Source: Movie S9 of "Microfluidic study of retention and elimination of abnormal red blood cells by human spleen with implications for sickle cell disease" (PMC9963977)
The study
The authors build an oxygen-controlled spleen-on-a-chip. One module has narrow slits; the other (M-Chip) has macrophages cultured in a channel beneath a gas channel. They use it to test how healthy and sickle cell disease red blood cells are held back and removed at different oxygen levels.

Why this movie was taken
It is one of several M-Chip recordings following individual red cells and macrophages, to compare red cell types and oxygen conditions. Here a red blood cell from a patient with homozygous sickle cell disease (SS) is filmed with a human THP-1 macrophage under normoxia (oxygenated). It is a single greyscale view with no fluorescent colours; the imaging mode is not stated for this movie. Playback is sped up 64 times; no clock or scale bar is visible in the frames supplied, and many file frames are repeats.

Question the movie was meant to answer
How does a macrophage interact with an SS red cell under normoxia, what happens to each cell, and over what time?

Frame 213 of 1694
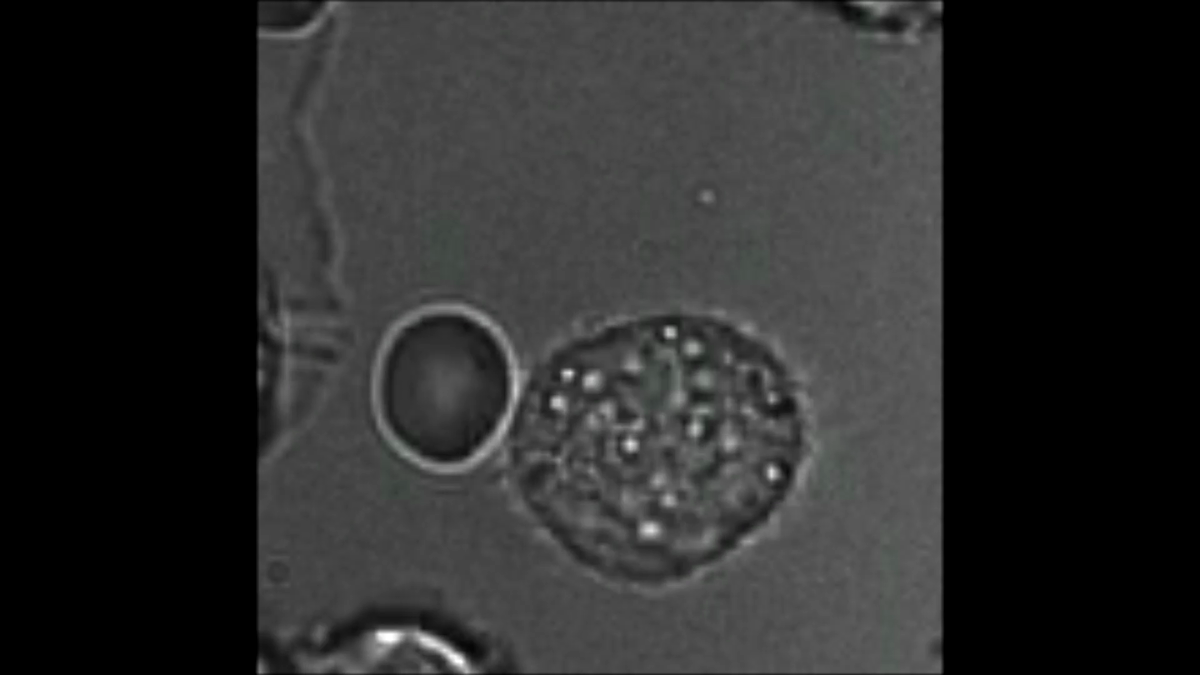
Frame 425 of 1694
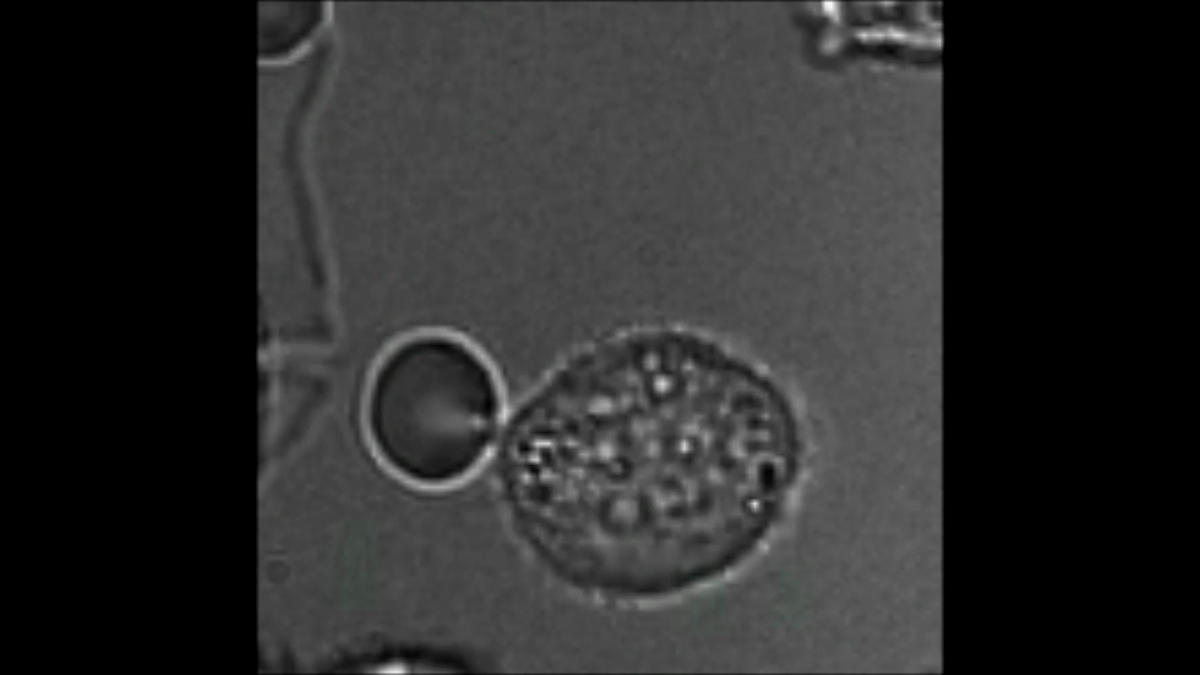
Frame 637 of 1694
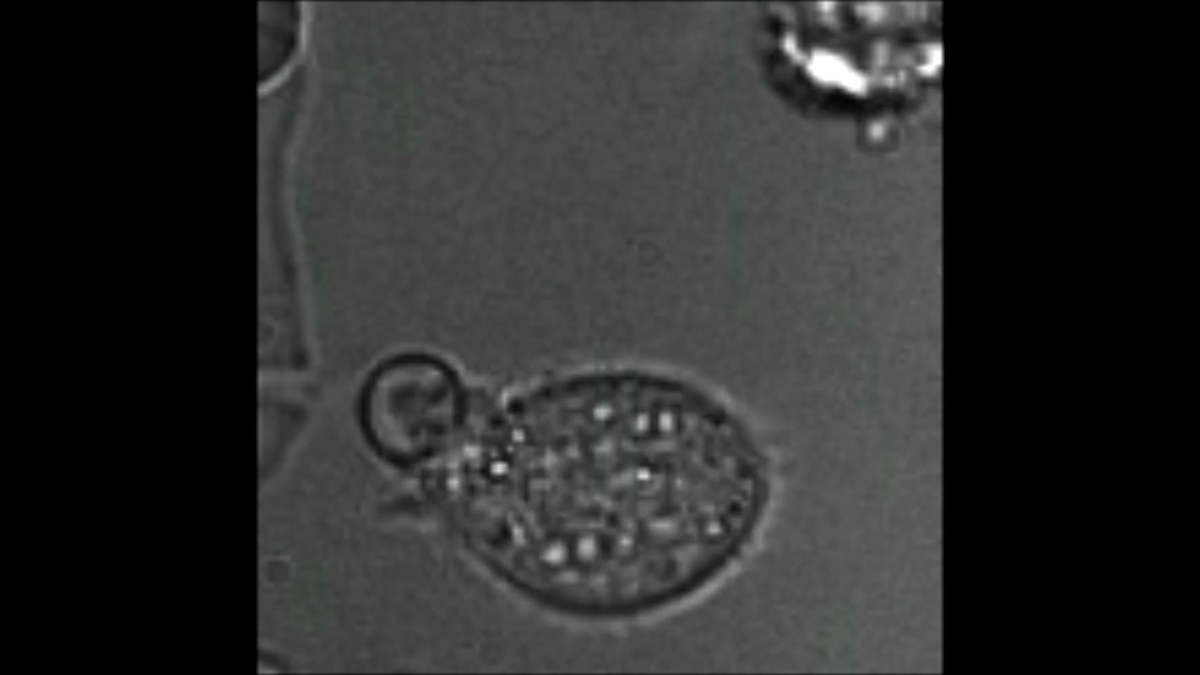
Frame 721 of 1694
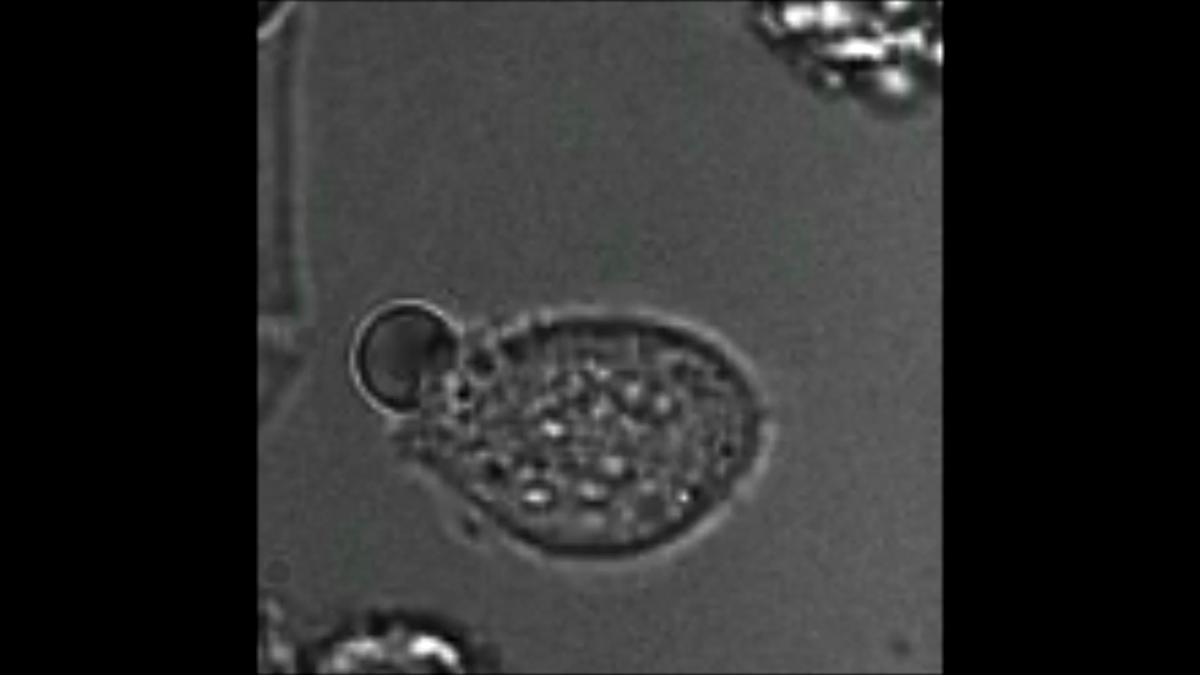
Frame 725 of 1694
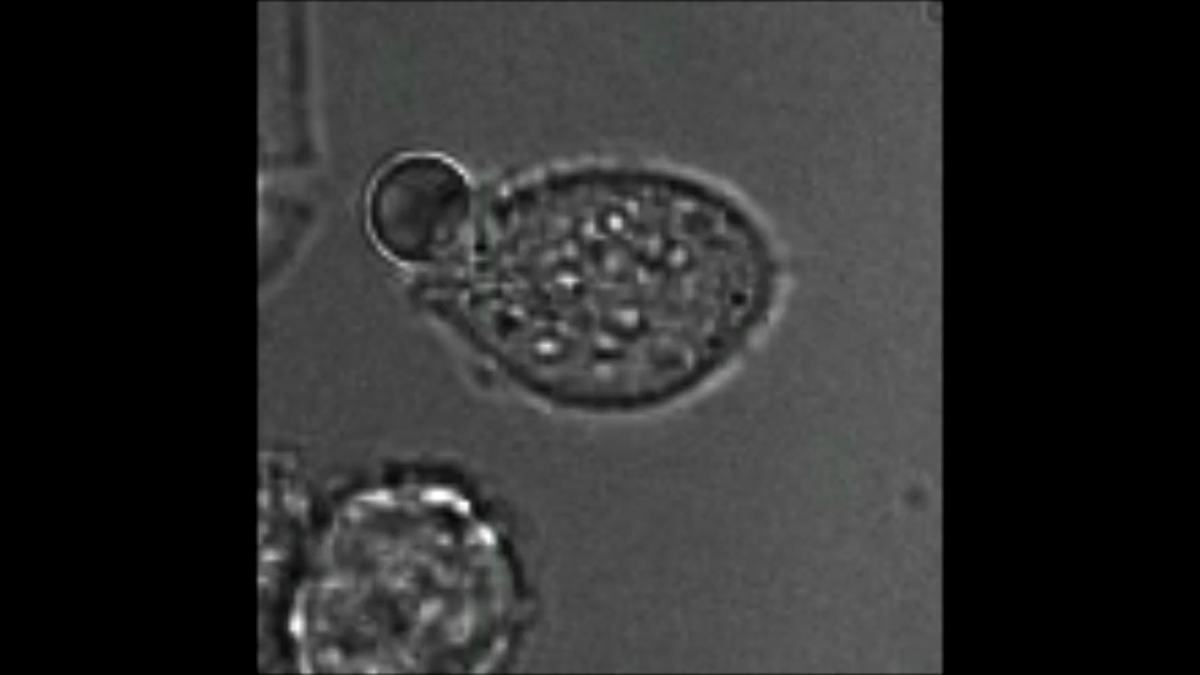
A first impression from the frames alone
Pale cone with its apex at the contact precedes the red cell's rounding. Seen: at 425-436 a pale wedge fans into the red cell from the touching point and is flanked by darker cytoplasm, while the outer outline is still smooth. It comes before the diameter falls. Inference: this could be a membrane crease fanning out from a point pull, a thin actin-driven protrusion, or local thinning of the haemoglobin layer. Notes report a similar cone before rounding and uptake in Movie S7, so it may be an early mechanical sign of attack. A tilting dimple is the main alternative.

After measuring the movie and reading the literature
Macrophage pinch stretches red cell's pale centre
Shortly before this sickle-disease red cell shrinks into a ball, its pale centre becomes a wedge pointing at the spot where the macrophage touches it; the authors already describe this step as a pinch forming a 'semi-conical synapse' before the cell is pricked and bursts.

The pale cone is real in this cell, but it is a step the authors already named. What makes it, and whether it causes or predicts rounding, could not be tested: there are no focal stacks, labels or force data, and my neighbour-cell control in S7 failed.

For the first ~400 file frames the red cell rests against the macrophage with a diffuse pale centre. At 400-409 a small notch appears in its rim at the contact while the pale centre stays put. At 412 the pallor moves: its centroid shifts from about -0.1 to about +0.2 radii toward the contact by 415-430, narrowing into a wedge. Contact-sector contrast reaches 34-64, against 13.4 ± 4.9 earlier and at most 7.6 on the far side. Focus shows no jump at onset.

Two parts of the first reading change. The outline is not smooth at the start, because the notch comes first. And the diameter does not wait: fitted radius slips by about 4% as the cone forms. The large fall, to 58-59 px, comes at 460-496. Between the two the pallor re-centres and a granular gap opens at the contact.

I favour a local pinch or pull that draws the dimple into a trough toward the contact (inferred, about 70%). Tilting should shorten the outline along one axis, but the measured radii fall together. A macrophage protrusion may make the notch and bright spot; one focal plane cannot separate push from pull.

A clear wedge precedes marked shrinkage in 2 of 2 non-sickled-shape SS cells followed under normoxia. In the second, S7, contrast rises at 298, one kept frame before the radius begins to fall, and then both change together; I saw no notch first and no relaxation there. In S10 the pale centre fans to the contact amid folding. The irreversibly sickled cell of S8 shows streaks, not one cone. S12 starts round and S14 was only sampled.

The source text says the macrophage 'pinched the RBC membrane and formed a semi-conical synapse', after which the cell 'was pricked and burst into a spherocyte'. Fig. 4A marks the same wedge in S7 as 'Pricking'. Fig. S2 shows this very cell before and after, though its panels miss the cone at its clearest. Elsewhere, macrophages are reported to squeeze opsonised red cells and pinch off their tips.

What is left is a finer time course - notch, cone, relaxation, opening, collapse - in one cell. As a discovery it scores low.

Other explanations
1. Tilt or fold of an ordinary dimple (~15% as the whole story). For: the pallor shifts as a whole, fitted radius drops ~4% at onset, other red cells in S7 flip and show lens-shaped pallor, S7's target becomes angular, S10 plainly folds or tilts. Against, in S9: up, down and left radii all fall by a similar ~2-3 px, not along one axis; the wedge narrows to the contact; a notch comes first.
2. Thin macrophage protrusion indenting or overlying the red cell (~12%; may coexist). For: notch at 400-409, bright spot near the apex at 412-430, granular material in the gap at 451-484. Against: the broad smooth part of the wedge is continuous with the pallor and has no edges of its own.
3. Focus or display artefact (~3%). For: focus does alter halo and radius in this movie. Against: contact-specific, no focus jump at onset, repeats in S7.
Push then pull is possible and cannot be resolved here.

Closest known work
PMC9963977 (opened, source): nearest. Same step, same experiment, named and interpreted. Left over: a frame-by-frame time course for one cell.
PMC7948798 (opened, passages): macrophages squeeze human red cells and often pinch off the tip at cup closure; hourglass shapes in sinking phagocytosis. Differs: opsonised cells, during engulfment; no pale cone before rounding in the passages read.
PMC11838726 (opened, passages): target-cell tension decides trogocytosis versus phagocytosis; no cone in the passages read.
PMC10752522 (opened, passages): models red cell retention by macrophages; no pricking or conical synapse in the passages returned.
PMC13253326 (not opened; search result only): submicrometre sampling of living cells by macrophages.
The earlier work the paper cites for AA red cells (its ref. 28) was not identified or opened.

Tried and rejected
Automated 'notch depth' was unreliable (jumps to 0.9 when the interior brightens above threshold), so the notch rests on images. The S7 neighbour-cell control failed: wrong radius before frame 286, cell cut by the frame edge, later readings mostly 14-22 with one of 58 at frame 313. That 58 exceeds S7's own onset value of 43, so sector contrast alone is not shown to be specific to attacked cells. The S7 circle fit is poor once the cell stops being round. The S9 sector was chosen after seeing the wedge, and angles of 35-70 degrees were left out of the comparison. No rate of cones away from contacts could be obtained. That sickled cells skip this step is the authors' claim, not checked.

